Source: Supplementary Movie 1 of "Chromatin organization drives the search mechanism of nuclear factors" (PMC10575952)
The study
The authors built a microscope that combines single-molecule tracking of HaloTag-labelled nuclear proteins with multifocal structured illumination (mSIM, about 150 nm resolution) of DNA, and use it in living human osteosarcoma (U2OS-derived) cells to study how nuclear proteins move and search for their targets.

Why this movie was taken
It gives example acquisitions for five proteins, one per panel, left to right: HaloTag alone (inert tracer), p65 (NF-kB subunit), p53, CTCF (architectural protein) and histone H2B. Red spots should be single molecules labelled with JF549 HaloTag ligand; blue should be DNA stained with Hoechst 33342 (colours inferred from the methods). mSIM images were taken before and after each tracking movie, so the blue is probably a still reference. Tracking was at 100 frames per second with 5 ms laser flashes; playback is 30 per second. The printed clock runs from 0 to 9980 ms; some file frames are duplicates. Scale bar 5 µm. Any treatment of the p65 or p53 cells is not stated for this movie.

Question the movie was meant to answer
How do single molecules of each protein move in the nucleus, and where are they relative to DNA density?

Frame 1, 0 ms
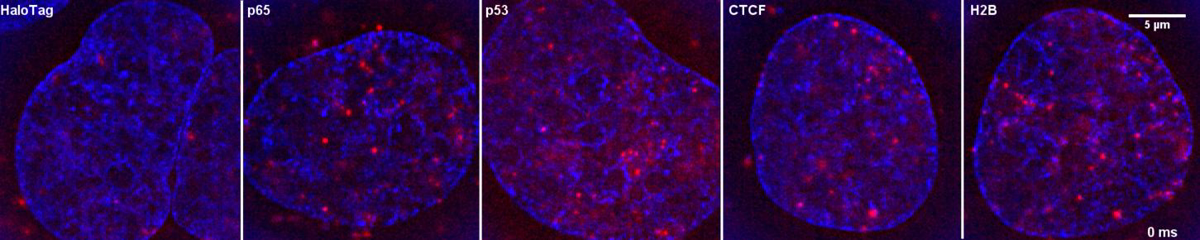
These are living osteosarcoma nuclei, in which Hoechst shows DNA packed into a thin peripheral rim, probably lamina-associated heterochromatin, and into interior clumps separated by DNA-poor space, including dark pockets that are probably nucleoli. Nuclear proteins search this landscape by diffusing, colliding with chromatin and sometimes binding. From other work, H2B is mostly locked into nucleosomes, CTCF holds its DNA sites for around a minute, p53 and p65 usually bind for seconds or less, and HaloTag alone has no chromatin target. Tracking at 10 ms intervals will test how these differences shape motion and position relative to DNA density.

At time zero, H2B, CTCF, p53 and p65 nuclei all contain compact JF549 spots, as expected of molecules that barely move during a 5 ms flash. The HaloTag nuclei have almost none; free tracer probably travels far enough to blur, though sparse labelling could also explain this. The p53 nucleus adds a diffuse haze above its cytoplasm, probably mobile or out-of-focus p53, and its spots lie both beside and over DNA clumps. Some p65 spots lie outside the nucleus, consistent with its known cytoplasmic pool. One frame cannot separate binding from a brief pause.

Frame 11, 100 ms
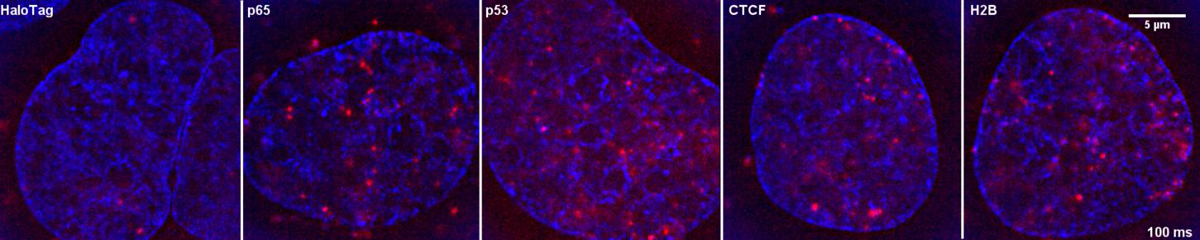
Over these 100 ms the five proteins begin to separate by how long their molecules stay in one place. Most HaloTag molecules appear briefly inside the nucleus, each at a different place and gone within a few frames, as expected of a tracer with no chromatin target. One beside a probable nucleolus is an exception, at the same site at 60, 80 and 100 ms. Their compact spots weaken my earlier suggestion that blur hides them; low labelling or rapid loss from focus may matter more.

Several H2B and CTCF molecules hold position throughout, consistent with anchoring to chromatin, although one bright H2B spot disappears within 20 ms, through bleaching, blinking or movement out of focus.

p65 and p53 behave as mixtures. One p65 molecule appears by 40 ms and remains, while another, steady until 80 ms, is gone by 100 ms. One p53 spot stays beside a DNA clump while a nearby group reshuffles and the brightest spot there disperses by 20 ms. That is probably transient binding amid rapid search, but disappearance alone does not prove unbinding.

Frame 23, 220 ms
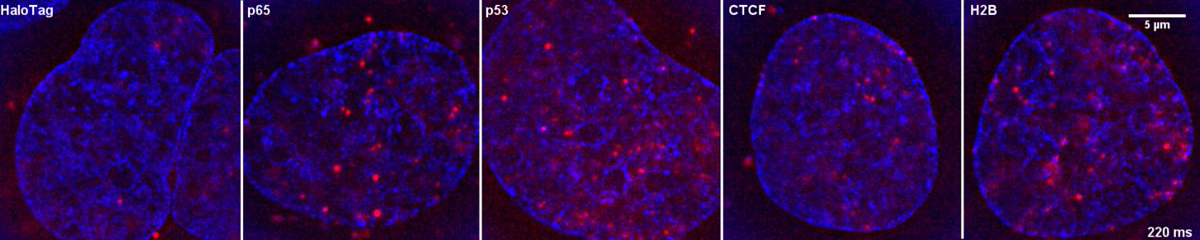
P65 now shows three behaviours in one nucleus, as expected of a transcription factor that alternates between searching and binding. Several molecules, including pairs beside DNA clumps, hold position for all 120 ms and are probably chromatin-bound. A bright one present at 100 ms is gone by 120 ms. Another appears by 160 ms, seems to shift about half a micrometre between views 20 ms apart while staying in one neighbourhood, then is gone by 220 ms. If it is a single molecule, that is too much movement for tight chromatin binding, and suggests local exploration. Two more are in place by 200 ms and have not moved by 220 ms, but this is too brief to prove binding.

H2B and CTCF again have steady molecules, yet H2B also shows bright, short-lived ones, possibly histones outside nucleosomes. A bright CTCF signal near the nuclear edge fades by 220 ms, through bleaching, focus loss or release. In p53, the molecule beside a DNA clump persists while others turn over, and a second settles beside the DNA ring around a probable nucleolus by about 160 ms and stays. Most intranuclear HaloTag remains fleeting, but the molecule beside its own probable nucleolus is still at the same site from 100 to 220 ms. An inert tracer has no known target there, so it is probably stuck nonspecifically.

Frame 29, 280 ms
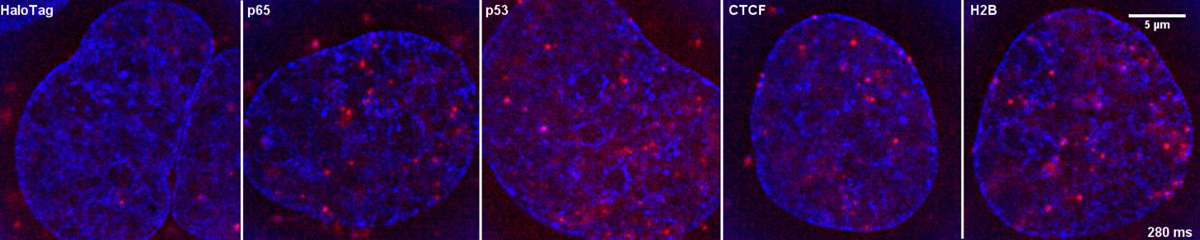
P65 shows bound and searching molecules side by side. A group beside a DNA clump stays put throughout, probably on chromatin, whereas one molecule in DNA-poorer space moves about 0.3 µm in much the same direction at each 20 ms view, nearly 1 µm in all. If it is one molecule, that is too fast for chromatin motion and fits slow diffusion; three aligned steps can arise by chance, without directed transport. Two other bright p65 molecules vanish, by 240 and 260 ms.

The HaloTag molecule beside a probable nucleolus, in place since 60 ms, still holds position from 220 to 280 ms. More than 200 ms at one site fits nonspecific sticking or dye caught on a structure; immobility alone does not prove specific binding. HaloTag just outside the envelope still turns over between views.

CTCF keeps its steady group and gains a molecule that stays from 240 ms. p53's clump-associated molecule persists, and so does the one at the nucleolar DNA ring. A bright H2B signal fades, then returns at the same site, suggesting blinking rather than release.

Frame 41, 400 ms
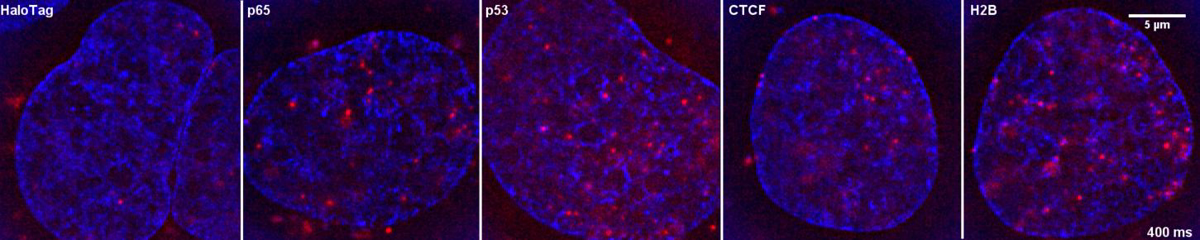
HaloTag shows its two extremes here. The molecule beside the probable nucleolus dims, nearly vanishes at 360 ms and returns at the same site by 380 ms. It has now stayed in place from 280 to 400 ms, so the gap is probably blinking, which strengthens the case for stuck tracer or dye. Just outside the envelope, HaloTag appears in a new place at almost every view. If the compact spots at 320, 340 and 360 ms are one molecule, it moves about 1 µm per 20 ms, roughly as expected of an unanchored protein; different molecules passing through focus would look similar.

p65 keeps its central group beside a DNA clump, still probably chromatin-bound, while another molecule is newly in place in the nucleus by 400 ms. p53's clump-associated molecule persists amid turnover. CTCF and H2B retain steady groups, but a bright CTCF molecule is prominent only around 340 ms, and some longer-lived CTCF signals are lost by 400 ms; bleaching, defocus or release could explain this.

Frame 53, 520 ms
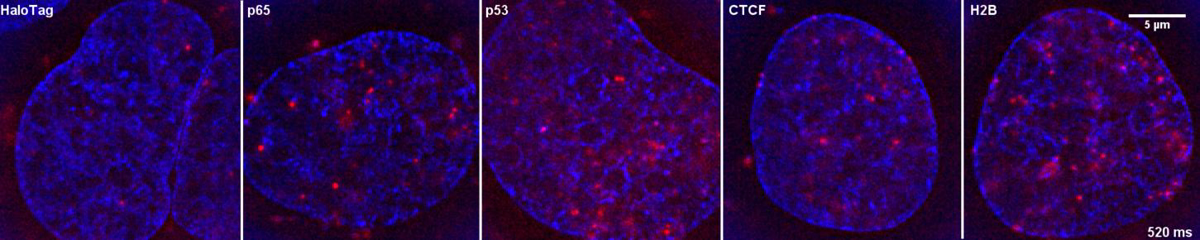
P53 holds several apparent binding sites at once here. The clump-associated molecule and the one beside the nucleolar DNA ring both persist from 400 to 520 ms, and another, in the lower nucleus, is in place from about 420 ms and still there at 520 ms, while most lower-nucleus p53 changes between views. About 100 ms of stillness is far too long for free diffusion and fits transient chromatin binding, though it does not show that the sites are specific.

p65 behaves similarly: one molecule in the lower nucleus stays put from 420 to 520 ms, and the group beside a DNA clump largely holds. A bright central p65 signal, steady until 420 ms, drops sharply by 440 ms but stays compact at about half its brightness to 520 ms, so probably one of two overlapping dyes went dark rather than the site emptying.

The HaloTag molecule beside the probable nucleolus fades at 460 ms, disappears at 500 ms and returns at the same site by 520 ms, supporting blinking of a stuck tracer or dye. Outside the envelope, HaloTag still turns over.

CTCF loses several earlier steady signals, while others appear mid-nucleus. H2B keeps many anchored molecules.

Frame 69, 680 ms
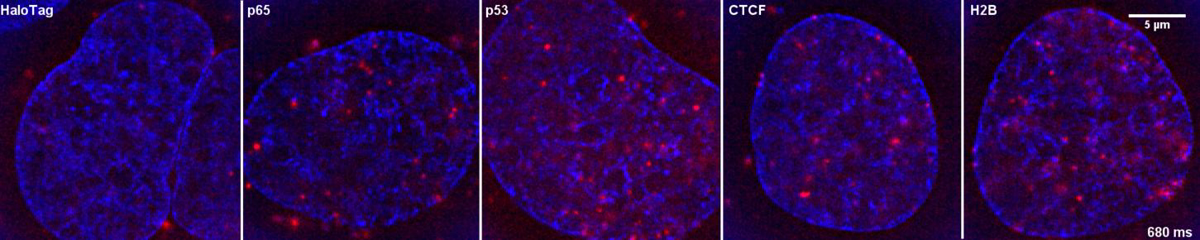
One of p53's longer contacts now ends from our point of view, while others and H2B stay anchored. The clump-associated p53, still in place at 580 ms, is lost by 600 ms; release, bleaching and defocus would all look like this. The p53 beside the nucleolar DNA ring and another near the upper envelope stay throughout. A further p53 in the upper nucleus is bright at 560 ms, faint at 600 and 640 ms, and back at the same site at 680 ms, so blinking or rebinding nearby is possible. One H2B molecule in the lower nucleus keeps its position throughout, as expected of nucleosomal histone.

CTCF also keeps a mid-nuclear molecule that only dims at 640 ms, and gains a lower one by 560 ms that is bright again near there at 680 ms. p65 loses its lower-nucleus molecule by 600 ms, but others, including one just inside the envelope, largely hold for 160 ms.

The HaloTag molecule by the probable nucleolus is absent from 560 ms. A second HaloTag lingers in the nucleus from 520 to 600 ms, so tracer sticking recurs and dwell alone is weak evidence of specific binding.

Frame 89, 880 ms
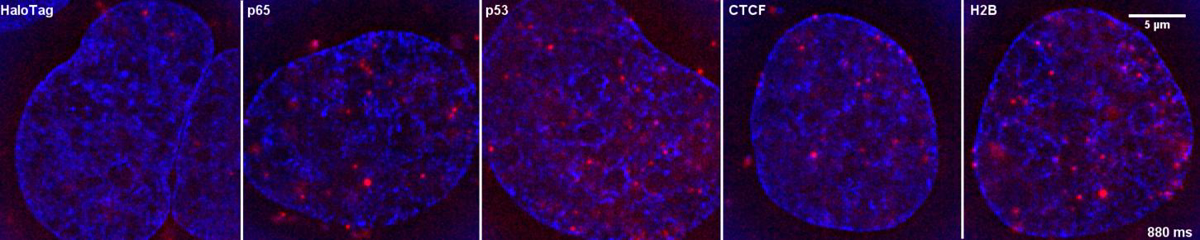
P53 searches and dwells in the same nucleus here. One p53 in the upper nucleus is at the same place at 680, 720, 760, 800 and 880 ms, dim between some views, so it is probably chromatin-bound and blinking. The one beside the nucleolar DNA ring stays compact at every 20 ms step. Others explore. If each is a single molecule, one beside a DNA clump shifts about 0.7 µm from 720 to 760 ms and is lost by 780 ms, while another shifts about 0.6 µm from 780 to 800 ms and is gone by 840 ms. That is too far for bound chromatin. Another p53, just inside the envelope, stays within about half a micrometre from 800 to 880 ms, perhaps confined or weakly bound.

p65's central group largely holds, but so does a p65 outside the nucleus for the full 200 ms. Chromatin cannot explain that one; cytoplasmic tethering or stuck dye could.

CTCF loses its lower molecule by 720 ms, while a lower H2B keeps its place. Intranuclear HaloTag stays sparse.

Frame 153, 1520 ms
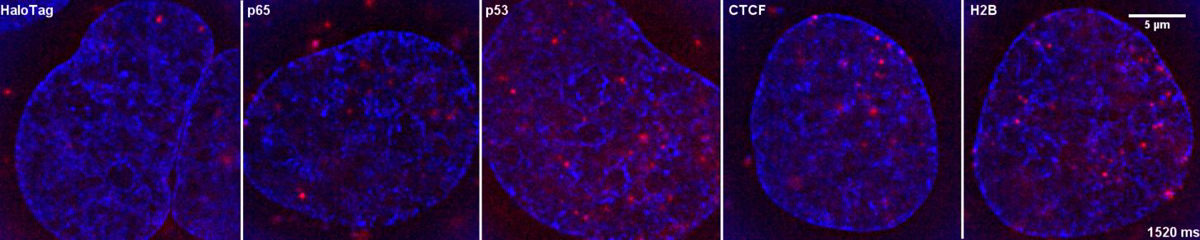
H2B shows what lasting attachment to chromatin looks like. One molecule on the DNA rim of a probable nucleolus keeps its place from 880 to 1520 ms, and the lower one noted before holds until 1320 ms before disappearing by 1400 ms, probably through bleaching or blinking. A brighter H2B near that rim is visible at 1000 ms, absent at 1080 ms, and back at nearly the same site at 1200 ms. That fits blinking better than release.

CTCF likewise retains a signal at the nuclear edge, and two molecules in the upper nucleus stay put from 1400 to 1520 ms, while the mid-nuclear one flickers, faint at 1400 ms, brighter at 1440 to 1480 ms and faint again at 1520 ms.

p65's central group has dimmed and thinned by 1520 ms, though faint compact signals remain at some of its sites; bleaching or release could explain the losses. A bright p65, close to the nuclear edge, holds from 1320 ms, but the extranuclear p65 persists for the full 640 ms, so long dwell again need not mean DNA binding.

Most p53 signals turn over, yet a minority do not: the p53 beside the nucleolar DNA ring holds for the whole 640 ms. HaloTag mostly changes sites.

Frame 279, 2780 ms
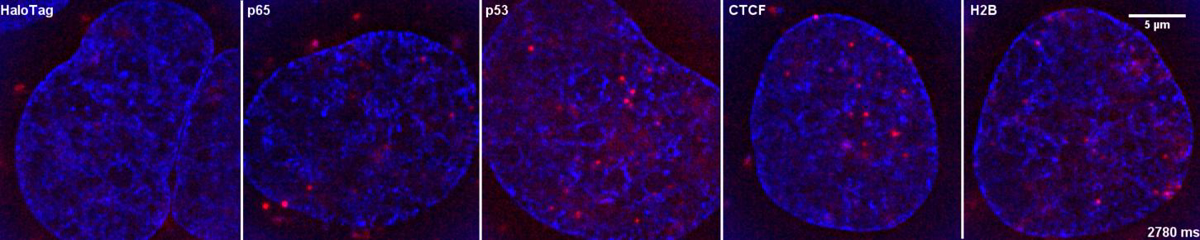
Over this longer window the nuclear proteins sort by how long they keep one site. Within the nucleus, 12 H2B and 9 CTCF sites, 5 p53, 2 p65 and no HaloTag sites are occupied in at least four-fifths of the 20 ms steps from 1520 to 2780 ms, the order expected if histones and CTCF are anchored and the transcription factors only partly so.

The p53 beside the DNA ring around a probable nucleolus is one of these. It is present continuously and at nearly constant brightness, which fits one long binding event better than repeated visits, though stuck dye cannot be excluded. By 2780 ms other p53 signals lie within about 2 µm of it, too brief a grouping to call a cluster.

CTCF keeps its nuclear-edge signal throughout, and a mid-nuclear molecule holds its position with one brief dark spell near 2 s. H2B retains many anchored molecules, but fewer than before, probably because of bleaching.

The bright p65 at the nuclear edge lasts until about 1960 ms, while most others turn over. The persistent extranuclear p65, and a similar CTCF signal, again warn against equating stillness with DNA binding.

HaloTag still changes sites outside the envelope and rarely forms compact signals inside.

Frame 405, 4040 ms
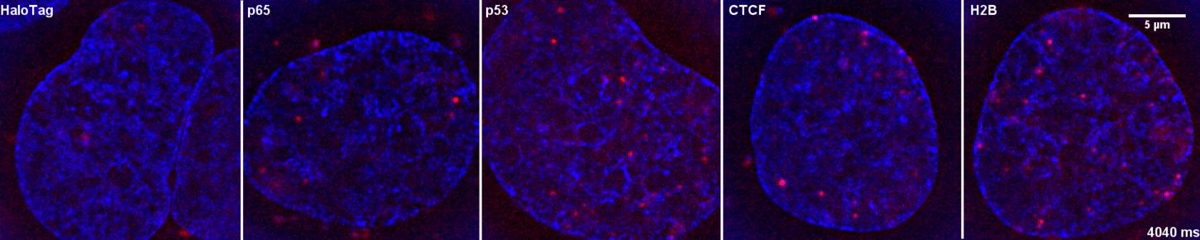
H2B again shows how chromatin anchors a protein: one molecule beside a DNA clump keeps its place in every view from 2780 to 4040 ms. A second holds from 3000 to 3400 ms before disappearing. Two new H2B signals, one at the nuclear edge, are steady from 3840 to 4040 ms. Two very bright H2B signals seen at 3400 ms are absent at 3200 and 3620 ms, so they are probably mobile, blinking or briefly in focus. Bright H2B becomes common again here, so bleaching alone does not explain the earlier scarcity.

p53 stays beside the nucleolar DNA ring without a break from 2780 to 4040 ms, still compact and bright, while its neighbours at 2780 ms have dispersed. That fits a stop longer than one second, within the average of about 3 s reported for p53 on chromatin (PMC5567047), and supports not calling the group a cluster. Another p53, in the upper nucleus, also holds a site for much of the interval, with dim spells.

CTCF keeps its nuclear-edge signal, but its mid-nuclear group is replaced. Nuclear p65 mostly turns over, and HaloTag inside is mostly fleeting.

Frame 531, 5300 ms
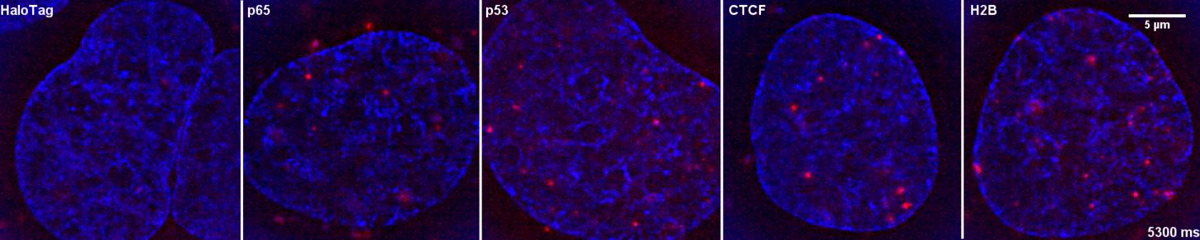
P65 makes a prolonged stop here, away from the dense clumps. This molecule is in place by about 4600 ms and stays at the same site at every 20 ms step to 5300 ms, with little loss of brightness. DNA density there is only slightly below the nuclear median, so the stop fits binding outside heterochromatin without proving open chromatin. About 0.7 s is close to the common 0.5 s p65 binding time measured elsewhere (PMC6353211). It outlasts the roughly half-second stay of the stuck HaloTag, but extranuclear p65 also persists. Another p65 shows at 4040 and 4460 ms but not between, suggesting blinking or a second visit. Hazy p65 along the envelope at 5080 ms is probably mobile or out of focus.

CTCF's long-lived signal at the upper nuclear edge fades by 5300 ms, through bleaching, defocus or release, but others at the edge remain and one near the lower edge holds from 4660 ms.

p53's long stay beside the nucleolar DNA ring ends abruptly between 4400 and 4500 ms. Such a sudden end after steady brightness is expected of one molecule bleaching or leaving. An upper p53 site recurs until about 4900 ms. H2B keeps a signal near its lower edge. HaloTag inside the nucleus forms only brief compact spots.

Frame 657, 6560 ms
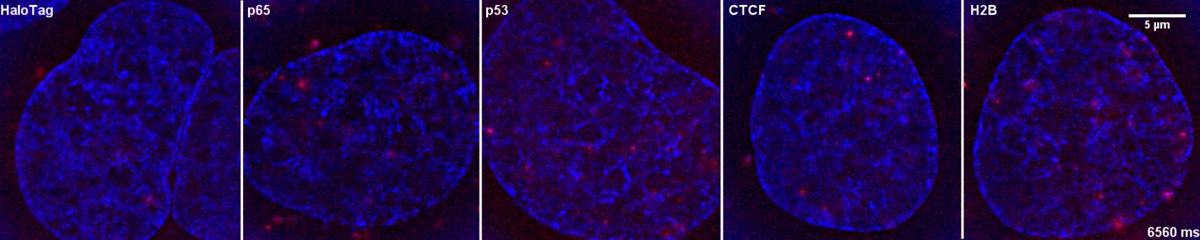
CTCF's visible population halves early in this interval, and this probably says more about the dye than about CTCF leaving DNA. Its lower-edge molecule is still visible at 5520 ms but gone by 5720 ms, and compact nuclear CTCF falls from about 13 to 7 per view by 5900 ms, then stays near that level. It does not vanish: three signals at or near the upper edge remain at 5920 ms, and new ones appear, one bright in the upper nucleus by 6360 ms. Since CTCF stays bound for one to two minutes in other work (PMC5446243), bleaching, blinking and passage through focus explain the loss better than synchronized release.

H2B keeps a signal near its lower edge, while a mid-nuclear one stays in place from 5720 to 6360 ms before vanishing, consistent with nucleosomal anchoring until the dye goes dark.

One interior p65 stays from 5540 to about 6250 ms, and another from 5780 to about 6500 ms, suggesting staggered, brief binding of roughly 0.7 s each. Yet the extranuclear p65 outlasts both.

Two p53 sites outlast these. One at the left margin holds without a break for the whole interval, and the site at the nucleolar DNA ring is occupied again from about 5500 ms, as if favoured. Other p53 turns over. HaloTag inside the nucleus is brief at several sites.

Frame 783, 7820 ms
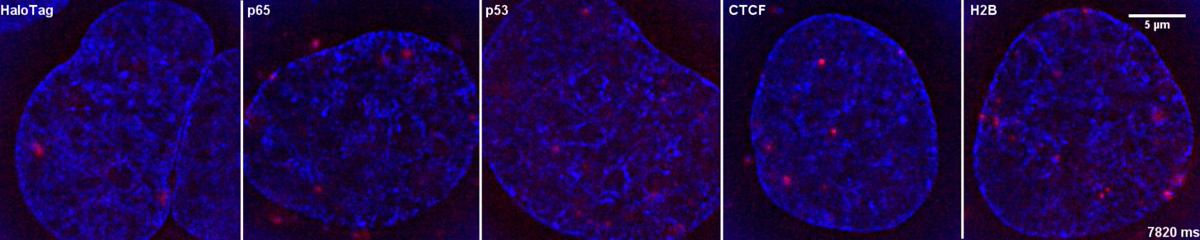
CTCF again shows long anchoring to chromatin: a molecule in the middle of its nucleus keeps its place from about 6920 to 7820 ms, close to 900 ms at nearly every 20 ms step, and another above it holds from 7600 ms. New CTCF molecules that appear and then persist support the view that its earlier decline came from the dye rather than mass release.

H2B retains its lower-edge signal throughout, as expected of a nucleosome. One p65 stays from about 6680 to 7200 ms and is gone by 7400 ms, while another just inside the envelope holds from about 7100 to 7600 ms with one short gap, probably transient binding. The extranuclear p65 again outlasts both.

p53 loses both its left-margin site and its nucleolar-ring site soon after 6700 ms, and its visible molecules mostly change between views, suggesting search or short stays. Intranuclear HaloTag appears at well-separated sites at 6760, 7200 and 7820 ms, as expected without a chromatin target.

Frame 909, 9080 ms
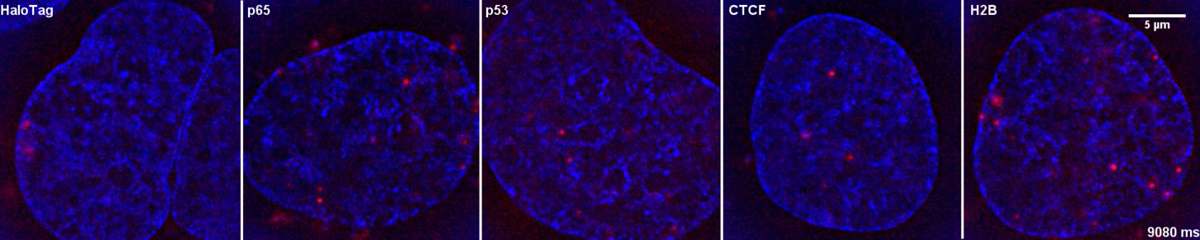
H2B again marks stable chromatin. Two molecules close together at the nuclear edge keep their places from 7820 to 9080 ms, as expected of histones in peripheral nucleosomes, and a third in the lower nucleus holds from about 8500 ms.

p65 makes a longer stop. Two molecules less than 1 µm apart in its lower nucleus share the same sites at 8660, 8880 and 9080 ms, probably bound to chromatin. One of these sites also holds a dim but compact signal in most views from 7820 ms onward, so a stay of about a second with blinking fits better than a later revisit. The extranuclear p65 still persists.

CTCF's mid-nuclear molecule remains until about 8240 ms and is lost by 8440 ms, while the one above it is gone by 8040 ms; bleaching or blinking could explain both. Another holds from 8880 to 9080 ms.

p53 mostly turns over. HaloTag inside the nucleus is hazy or brief, and its two signals near the envelope at 9080 ms cannot yet be called stuck.

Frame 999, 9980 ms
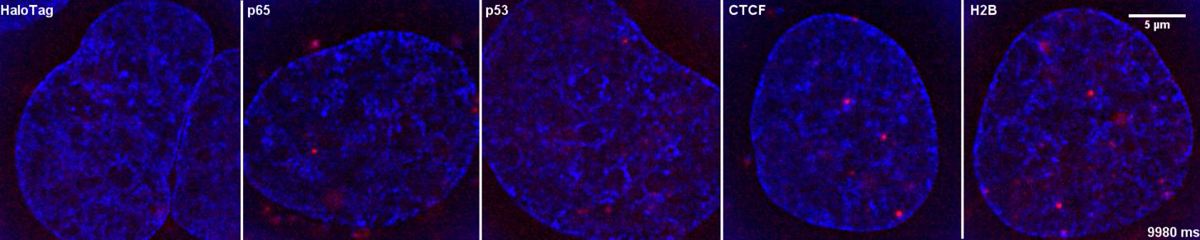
CTCF and H2B end the recording with molecules still anchored. One CTCF near the lower nuclear edge keeps its place from 9380 to 9980 ms, and another, farther in, holds its site from about 9700 to 9980 ms. One peripheral H2B and one in the lower nucleus hold until about 9660 ms and are dark by 9760 ms, more likely through bleaching or blinking than histone loss.

HaloTag near the envelope now looks mobile: its two signals blur into a haze by 9240 ms and are gone by 9380 ms, which argues against sticking.

p53 mostly searches, but one site beside the upper envelope recurs in most views from 9240 to 9980 ms, perhaps bound and blinking, or revisited. p65 loses its lower pair, while a central site near DNA clumps stays occupied from 9080 to about 9720 ms, another stop of over half a second. The extranuclear p65 still persists, so dwell suggests DNA binding only when combined with location and controls.

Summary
Nuclear proteins find their targets by diffusing through uneven chromatin and pausing where they bind. Hoechst shows a dense peripheral rim, interior clumps and DNA-poor pockets, but it is a still reference, so chromatin motion was not seen. H2B was the most consistently anchored: 82 nuclear stays lasted at least 1 s, and one signal at the lower edge lasted all 10 s. CTCF also stayed long, with 35 such stays, one at the upper nuclear edge until about 5.3 s and another until about 9 s. p53 and p65 mixed search with stops. One p65 moved about 0.3 µm per 20 ms before 280 ms, while another held from 4600 to 5800 ms. Most p53 moved on quickly, yet one held a site from about 160 to 4400 ms without a break. Intranuclear HaloTag was mostly fleeting, apart from a probably stuck signal from 60 to 540 ms and a dim one in the adjoining nucleus until 940 ms. All five nuclei show fewer compact signals late than early, probably through bleaching.

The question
The movie answers this partly. A bright nuclear signal is found again at its site 20 ms later in about 86% of cases for H2B, 79% CTCF, 75% p65, 47% p53 and 15% HaloTag. After 1 s the figures are 36, 38, 17, 17 and 0.1%. So H2B and CTCF stay longest, p65 and p53 are mixed, with p53 the more mobile at short times, and HaloTag is briefest. Dye loss shortens every stay, so these are not residence times. With one cell each, differences between cells are unknown. For location, the rim aside, H2B that stays at least 200 ms favours dense DNA (44% lie in the densest quarter, against 25% for brief H2B), as expected of nucleosomes. Long-staying p65, p53 and CTCF lie close to the chance distribution (22, 31 and 28%), and brief HaloTag is at chance. Any weaker preference would need more cells.

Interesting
A p65 signal just outside the nucleus persists from 0 to 9980 ms, and CTCF has a similar extranuclear signal. Both are broader than single nuclear molecules (about 0.6 against 0.4 to 0.5 µm) and dim gradually rather than in one step, so a cluster of dyes, trapped dye or autofluorescence seems likelier than one tethered molecule. I am confident of the persistence, not the cause. Organelle markers and dye-treated cells without HaloTag would test it.

p53 stays beside the DNA ring around a probable nucleolus from about 160 to 4400 ms, at steady brightness, then vanishes within 100 ms. The site is occupied again from about 5500 to 6700 ms. One long binding event followed by a later visit fits, so perinucleolar chromatin might be a favoured site; stuck dye might also explain it. My confidence in the stay is high and in the cause low, from one site. A nucleolar marker, a longer-lived dye and a DNA-binding mutant of p53 would help.

One p65 pauses away from dense clumps from 4600 to 5800 ms, where DNA density is slightly below the median, perhaps on regulatory chromatin or in a non-DNA assembly. I am confident it stays, unsure what holds it. Labelling active chromatin, and comparing wild-type with DNA-binding-mutant p65 before and after TNF, would separate these.

